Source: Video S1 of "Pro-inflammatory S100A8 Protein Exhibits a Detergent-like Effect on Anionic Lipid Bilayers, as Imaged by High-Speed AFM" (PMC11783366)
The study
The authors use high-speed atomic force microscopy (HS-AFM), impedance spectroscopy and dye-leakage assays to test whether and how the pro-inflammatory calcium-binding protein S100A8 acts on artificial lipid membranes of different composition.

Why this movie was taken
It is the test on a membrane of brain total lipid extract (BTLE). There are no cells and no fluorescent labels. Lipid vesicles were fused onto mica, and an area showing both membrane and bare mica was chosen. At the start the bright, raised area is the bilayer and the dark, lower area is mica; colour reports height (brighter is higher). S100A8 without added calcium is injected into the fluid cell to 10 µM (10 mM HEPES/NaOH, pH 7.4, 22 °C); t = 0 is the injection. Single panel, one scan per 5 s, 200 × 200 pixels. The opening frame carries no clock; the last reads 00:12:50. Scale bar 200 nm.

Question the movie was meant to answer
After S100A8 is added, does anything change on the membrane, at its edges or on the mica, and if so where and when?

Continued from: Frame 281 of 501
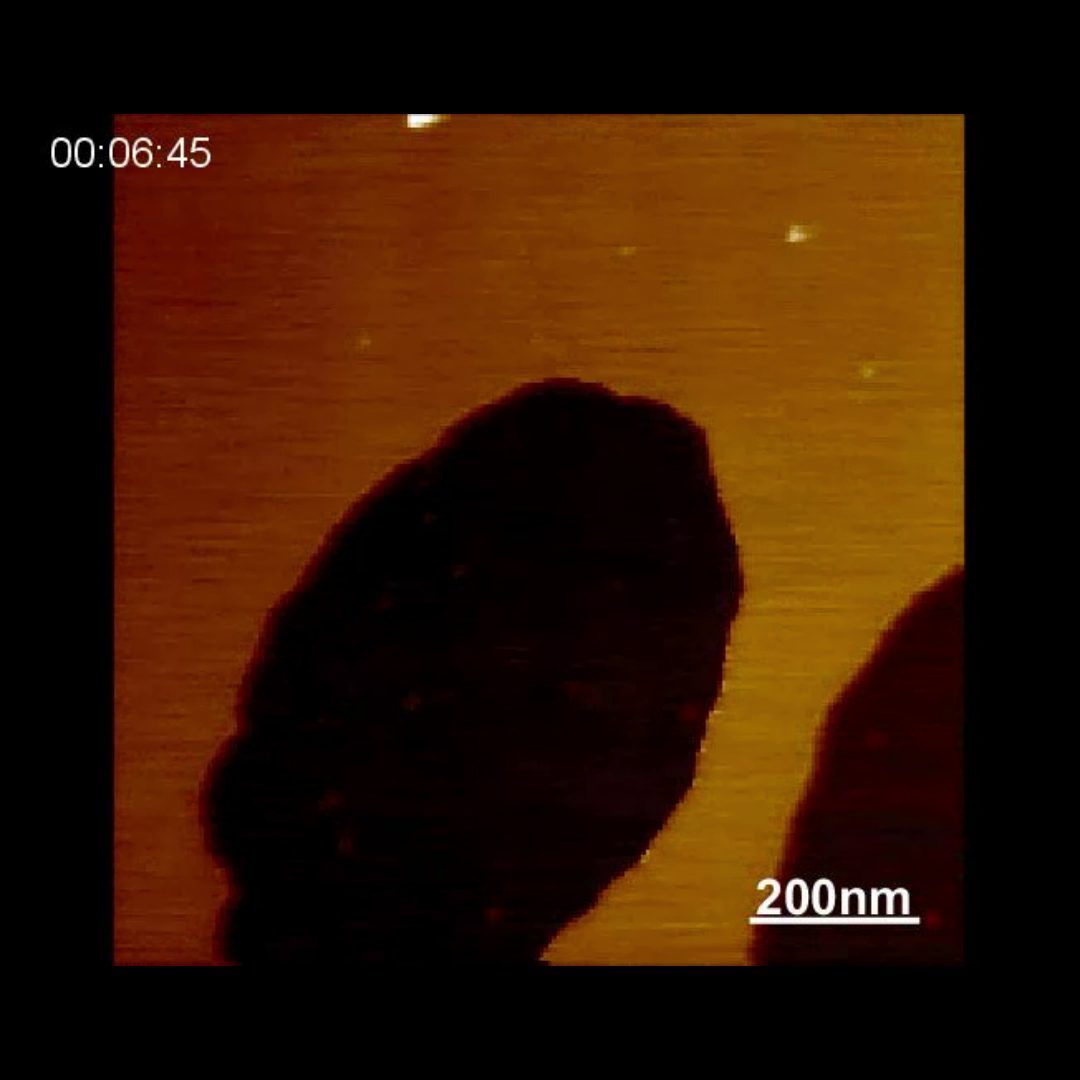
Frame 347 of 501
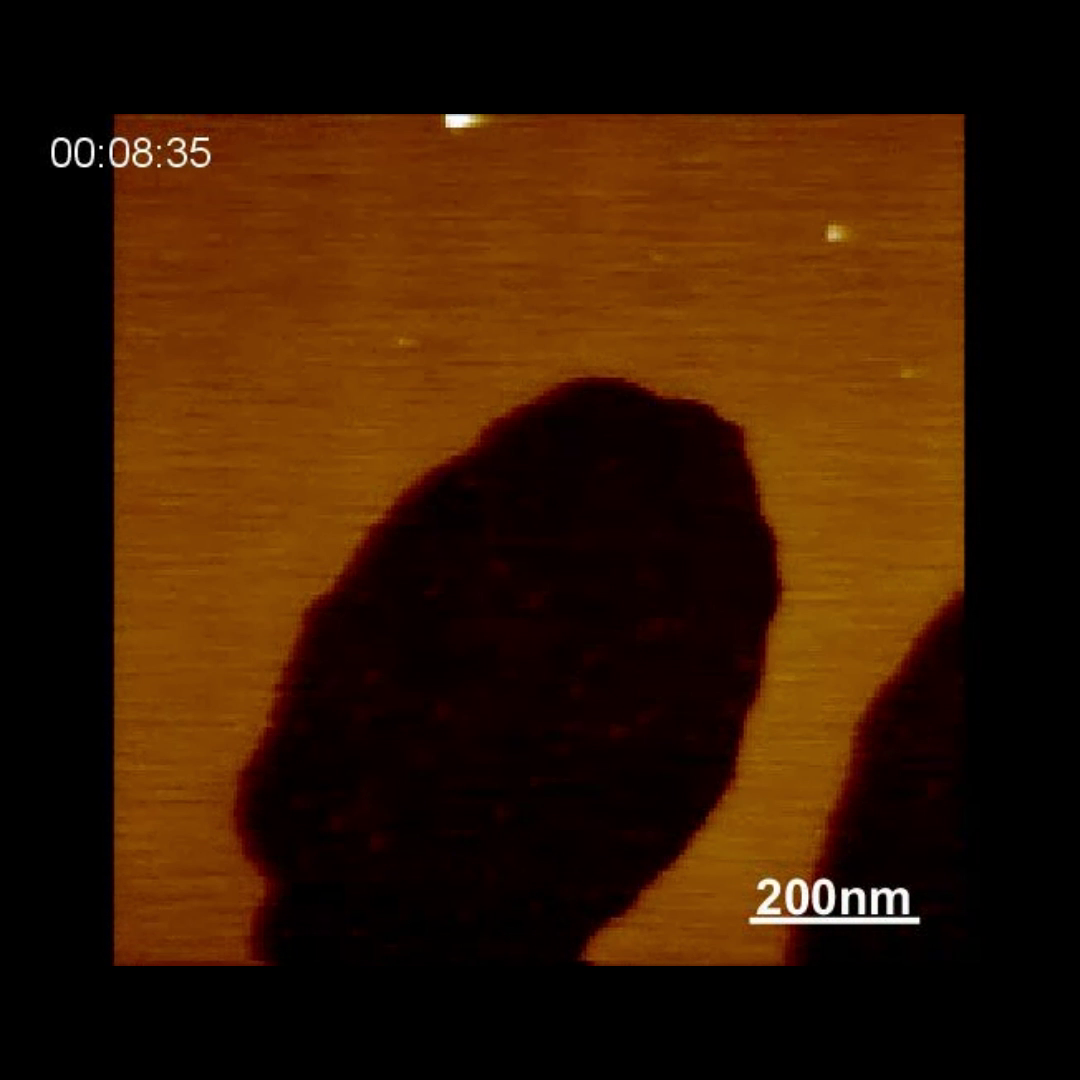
S100A8 still leaves the bilayer without visible damage at 8:35, but bare mica is now slowly gaining material. From about 7:15 more fine specks stand on it, spread across the defect rather than gathered at the rim. Their number rises from about 40 to 65-80 per square micrometre, and to over 100 by the end of the interval. Part of this pattern returns from one scan to the next, so it is real material and not only noise or altered contrast. The sheet's own texture does not change over the same time. The even placement fits S100A8 adsorbing to the mineral from solution, although lipid debris could look the same. The central speck, one nearer the defect's closed end and part of the small group keep their sites.

After removing about 45 nm of steady drift, the rim bulges and sheet-bound particles match those at 6:45, and the bridge keeps its width, with no pores. The bright points along the bridge-side rim come and go and are gone by 8:35, fitting the feedback overshoot suggested earlier rather than a bound protein collar. A slower attack, or small or flat binding on lipid, could still escape detection.

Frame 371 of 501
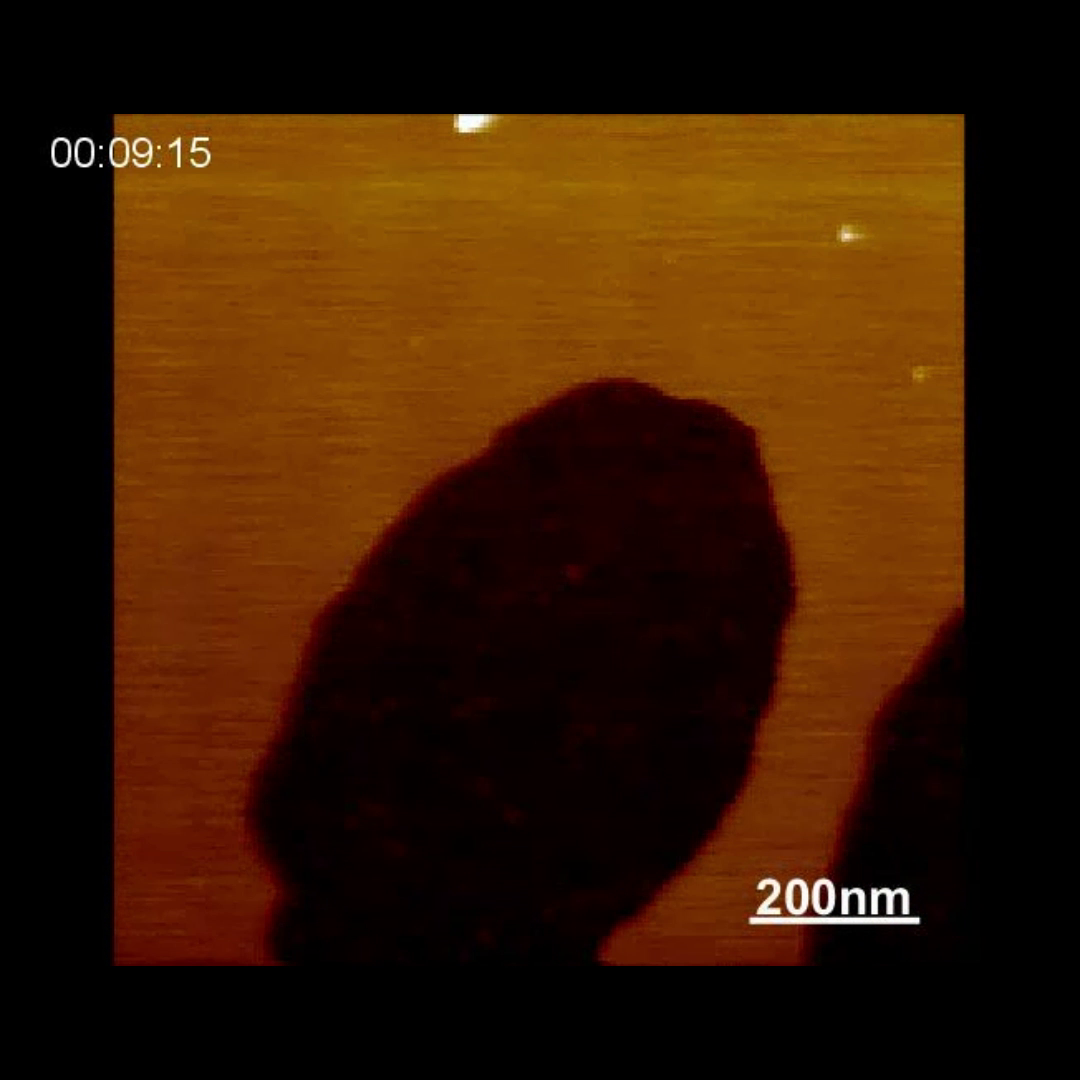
The mica is filling gradually while the bilayer still withstands S100A8 at 9:15. Fine specks now cover the whole defect floor at roughly 110 per square micrometre, about three times the level of the first minutes. They are clearest at 9:00-9:10, when the tip resolves them best. They show no preference for the rim, which fits independent adsorption from solution onto mineral; their identity as S100A8 is likely but not shown. At 9:15 the specks soften together, so this is probably lost resolution rather than desorption. Two specks toward the defect's far end from its rounded tip keep their positions from 8:35, and another becomes distinct near the middle by 9:00 and stays.

After removing about 15-20 nm of slow drift, the rim bulges and sheet-bound particles return to their places. The bridge is narrower by only a few nanometres, within one image point, and no pores open. The protein is therefore settling on mica without visibly breaking the lipid.

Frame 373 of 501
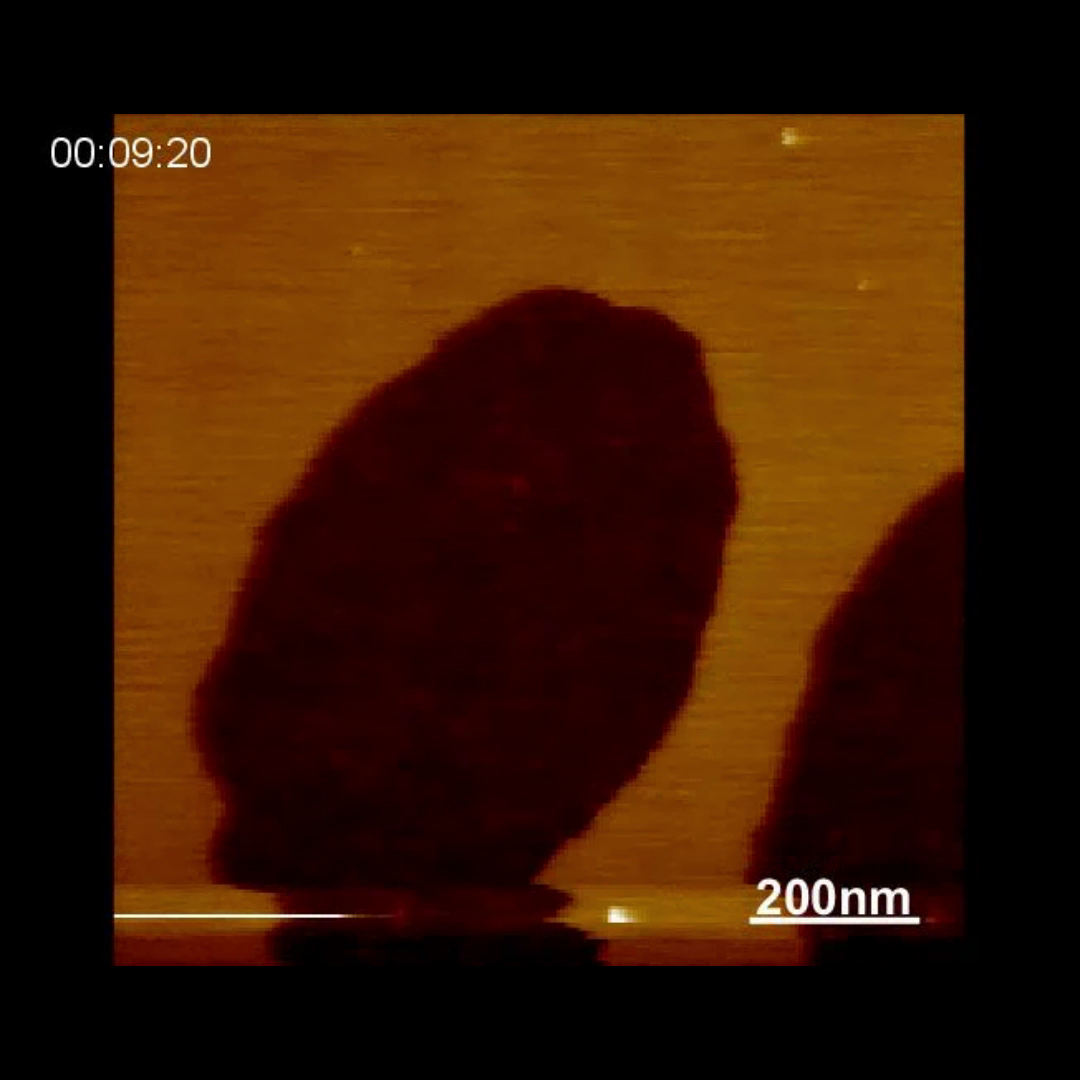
The bilayer is still withstanding S100A8 at 9:20; the jagged break near the defect's open end is another slip during the scan, not lipid tearing. Beyond the break, the rim still sits about where it did at 9:15. On the other side, rim, sheet-bound particles and the central mica speck have all moved together by roughly 125 nm. With that offset removed, the rim bulges match and the bridge keeps its width, with no pores or retreating edge, so the lipid still appears cohesive and pinned to mica.

The tall spot inside the distorted band could be a particle brought in from outside the earlier field or a feedback spike, so it is not evidence of protein binding. The streak beside it follows the scan line and is lost tracking.

On the mica, the central speck's move with the rim supports firm attachment. The finer specks are blurred in this scan, so it cannot show whether the filling has continued.

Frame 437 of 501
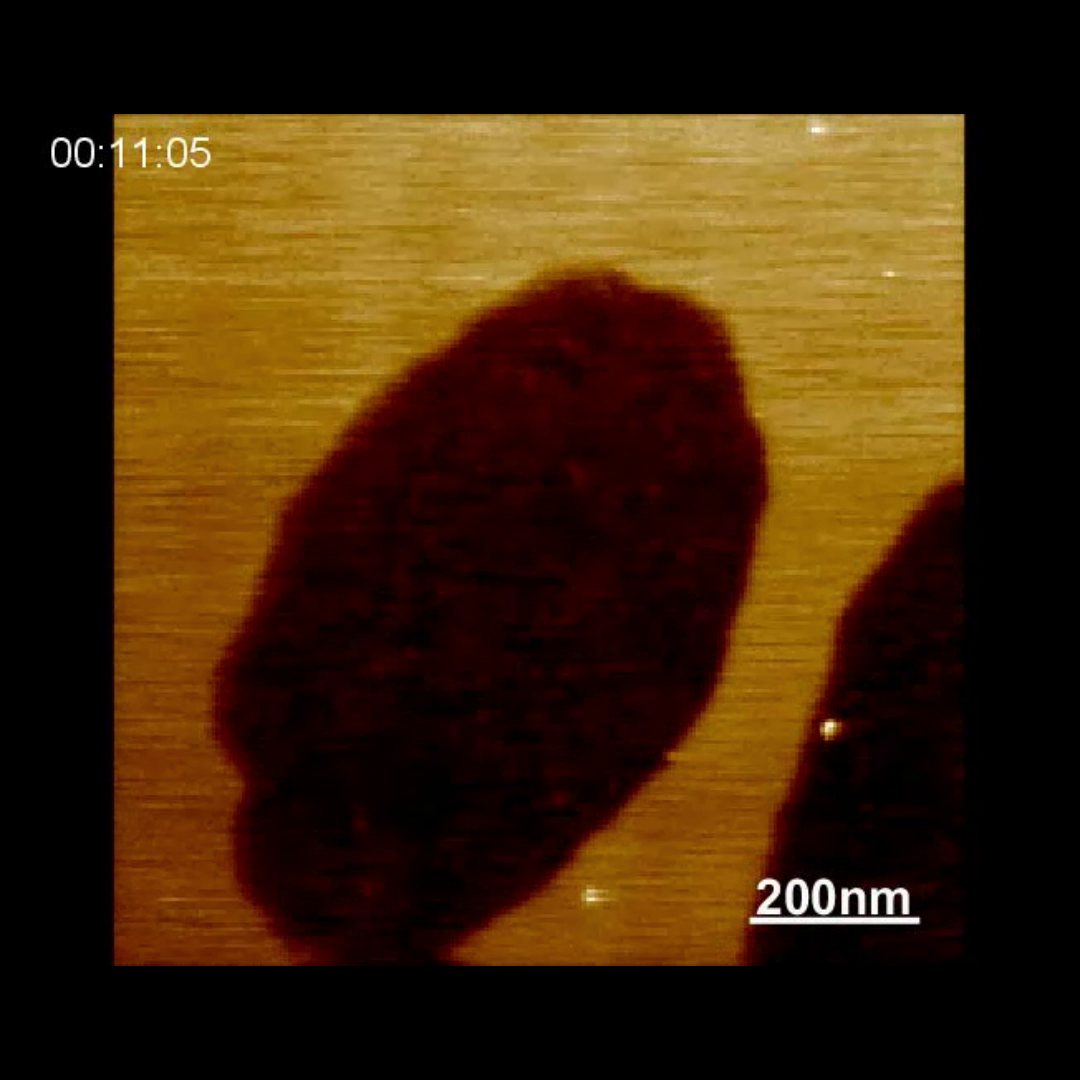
Bare mica is steadily gaining a fine granular coat while the bilayer stays whole. Between 9:25 and 11:05 the specks on the main defect's floor roughly double, from about 120 to over 200 per square micrometre, and its roughness rises from about 2.7 to 4% of the bilayer step. The texture covers the defect floor without a front, and it recurs more strongly from scan to scan. It is therefore deposit rather than noise, most likely S100A8 adsorbing to the mineral.

Larger loose material also arrives. A streaked object appears on the main defect's mica at 10:00, is a single streak at 10:05 and is then gone, so the tip is probably dragging it. From 10:05 a tall particle is seen beside the bridge in the second defect. It shifts on and off the rim until 10:25, is compact by 10:45, and has slid about 25 nm along the edge by 11:05, so it is held but not fixed. It is far larger than an S100A8 dimer: perhaps an aggregate, a vesicle or debris, possibly the same object carried across the bridge.

The edge does not give way beside it and no pores open, although the bridge narrows by about 5 nm, near the limit of measurement. The tall spot seen at 9:20 keeps its place on the sheet, so it was a real particle.

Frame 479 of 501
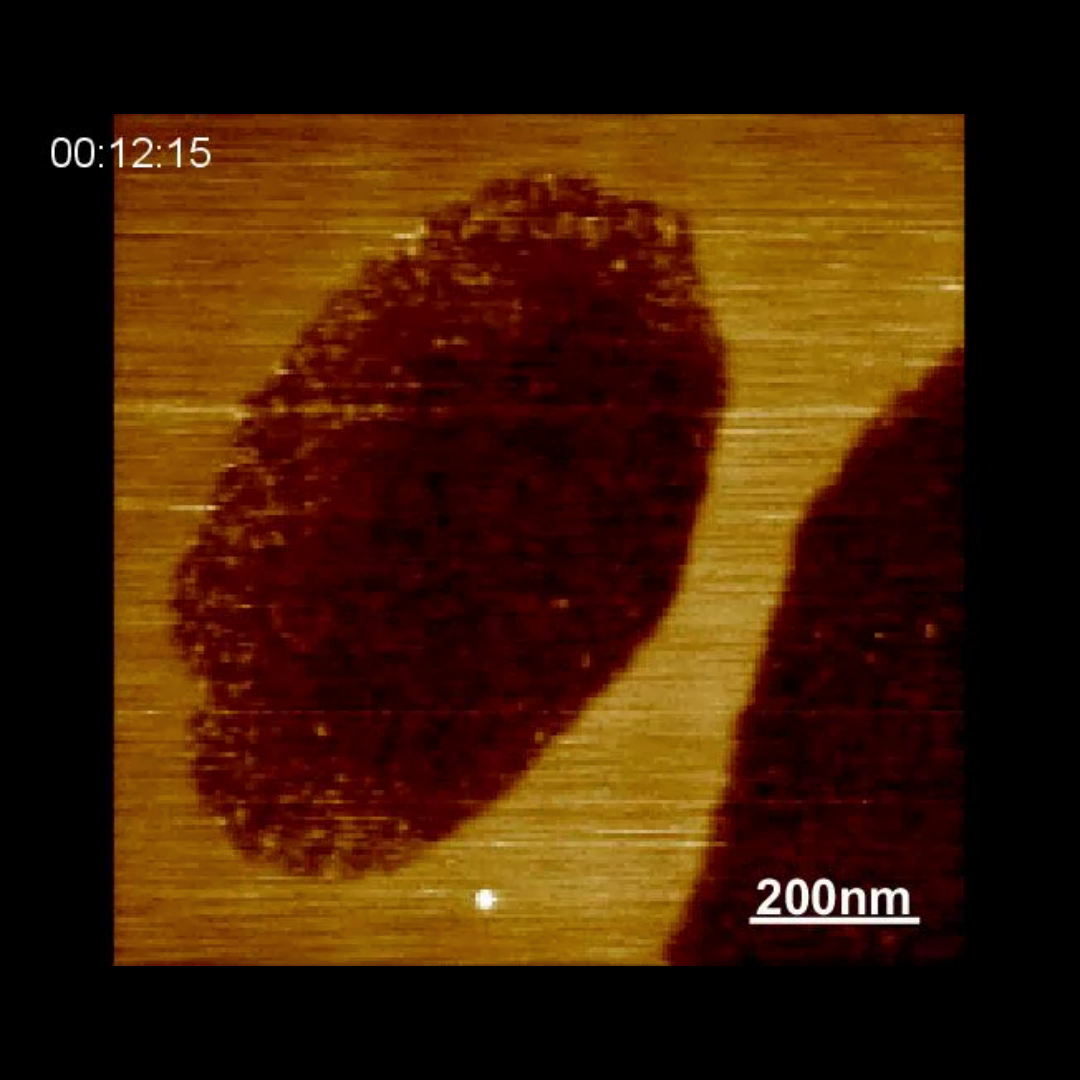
The filling of mica changes pattern: after minutes of even coating, taller granular material now builds up from the lipid edge. At 11:20 a fine grain covers much of the main defect, showing how far the even deposit has already gone. A few larger grains stand at the broad sheet's rim around 11:30, and from 11:40 a raised band follows that rim. It reaches about 60 nm inward by 12:00 and 110-140 nm by 12:15, an advance of some 3-5 nm/s. Once the slip at 12:05 is allowed for, the defect is still close to 590 nm across, so the grains cover former mica rather than eroded bilayer.

An even deposit followed by an advancing thicker band suggests that S100A8 on mica assembles further where lipid edge and adsorbed protein meet, though lipid drawn out with the protein could also contribute. The bridge-side rims of both defects stay almost bare of the taller grains. The second defect's clean rim faces the same way as the grainy one, so scan direction alone does not explain the pattern; perhaps edges of the broad sheet supply more material.

The sheet shows no pores. The bridge has lost roughly 15 nm since about 8:30, so a slight retreat of its edges is possible. The particle trapped on the bridge is gone by 11:25.

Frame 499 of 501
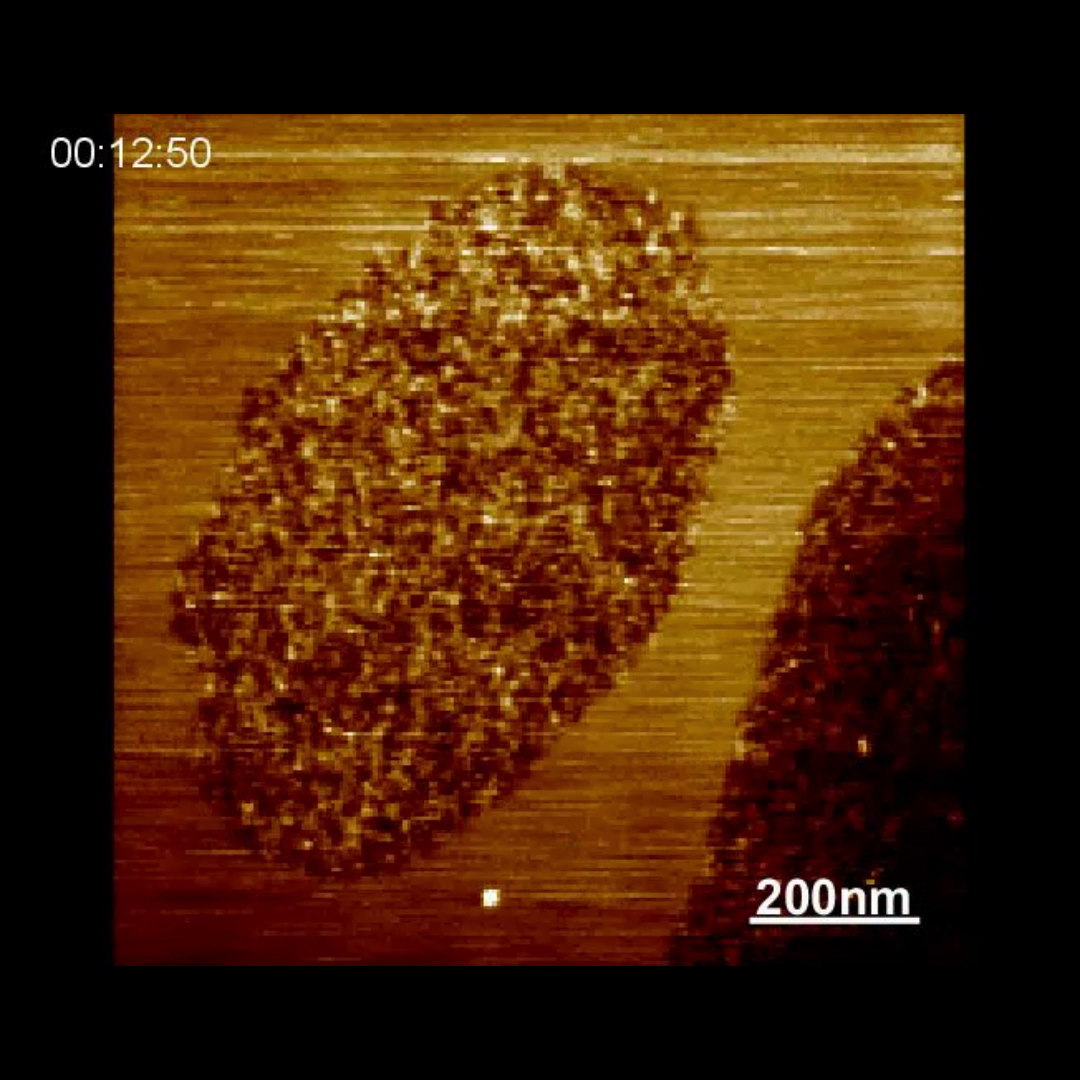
A tall granular layer takes over the main defect, covering almost all its mica within about 30 s. The edge band first continues inward at roughly 4 nm/s, reaching about 160 nm from the broad sheet's rim by 12:25 and about 190 nm by 12:30. Mica toward the bridge stays lower but is already finely grained. Tracking then fails at 12:35 and is poor at 12:40, and by 12:45 grains stand everywhere, up to the bridge-side rim. The last half is therefore filled in at most 15 s, either by a faster front or by the fine coat thickening everywhere at once; the lost scans hide which.

The front fits cooperative growth, with deposited material recruiting more. By 12:50 many grains stand about as high as the bilayer. S100A8 without calcium is known to form spherical aggregates averaging 4.7 nm high, though over many hours at 37 °C [PMC11066842], so protein alone could reach this height. Protein mixed with lipid pulled from the sheet is not excluded. The defect outline and bridge hold and no pores open, though lipid could still come from beyond the field.

By 12:50 grains also line the second defect's bridge-side rim, so bridge edges are not spared: the response there starts later.

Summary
The system is a brain-lipid bilayer on mica, with a bilayer bridge between two defects whose rims are probably pinned to the mineral. S100A8, added without extra calcium, had no visible effect at first. The surface could not be read from 5 to 40 s, but by 65 s the sheet was intact. For about seven minutes only sparse specks lay on the mica, no more than before injection. From about 7:15 a fine granular coat then built up evenly on the mica, from roughly 40 specks per square micrometre to over 100 by 9:00 and over 200 by 10:30. Around 11:30-11:40 taller grains rose along the broad-sheet rim of the main defect and advanced inward at about 3-5 nm/s, reaching about 190 nm by 12:30. After two poor scans the whole defect was filled at 12:45, and by 12:50 the second defect was filling from its bridge-side rim. Throughout, no pores opened; the rims hardly moved until 8:30, after which the bridge narrowed by about 15 nm. The sequence suggests adsorption on mica followed by cooperative thickening. The grains are probably S100A8 assemblies, perhaps mixed with lipid; height alone cannot identify them.

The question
Yes, there is a change, and it is mainly on the mica. It begins evenly across the defect from about 7:15 (compare frames 281, 347 and 437). It then thickens from lipid edges from about 11:30 and nearly fills the main defect by 12:45 (frames 437-479 and 479-499). The bilayer surface shows no pores, thinning or lasting coat, though loosely bound protein could go unseen; at its edges a retreat of a few nanometres is possible. Companion recordings with S100A8 on other lipid mixtures also show mica filling over minutes, and on DOPC/cholesterol the membrane patch visibly shrinks, which this brain-lipid sheet does not. Whether S100A8 causes the change, and what the grains contain, is only partly answered: none of these recordings is free of protein or lipid, and early binding during 5-40 s (frames 41-67) was missed.

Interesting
1. Filling has two stages: a slow, even coat and then a taller layer that starts at an edge and moves as a front. This could mean adsorption of single S100A8 units until the surface is crowded enough to assemble. I am confident of the order, moderately of the mechanism. Varying S100A8 concentration, and comparing with lipid-free mica and buffer alone, would test it; crowding should give a concentration-dependent delay before the second stage.

2. Grains fill mica, many standing about as high as the bilayer, while the rims barely move. They could be protein alone, since S100A8 forms spherical aggregates of similar height without calcium [PMC11066842], or protein with lipid drawn from the sheet or solution. I am confident of the placement, unsure of composition. Fluorescent lipid and labelled S100A8, or force mapping, would distinguish these.

3. Edges do not respond together: the main defect's broad-sheet rim starts about a minute before the second defect's bridge-side rim. Lipid supply, local edge chemistry, chance nucleation or tip disturbance could explain this; my confidence in any one is low. Many defects of different sizes, scanned in rotated directions and alongside unscanned areas, would separate them.

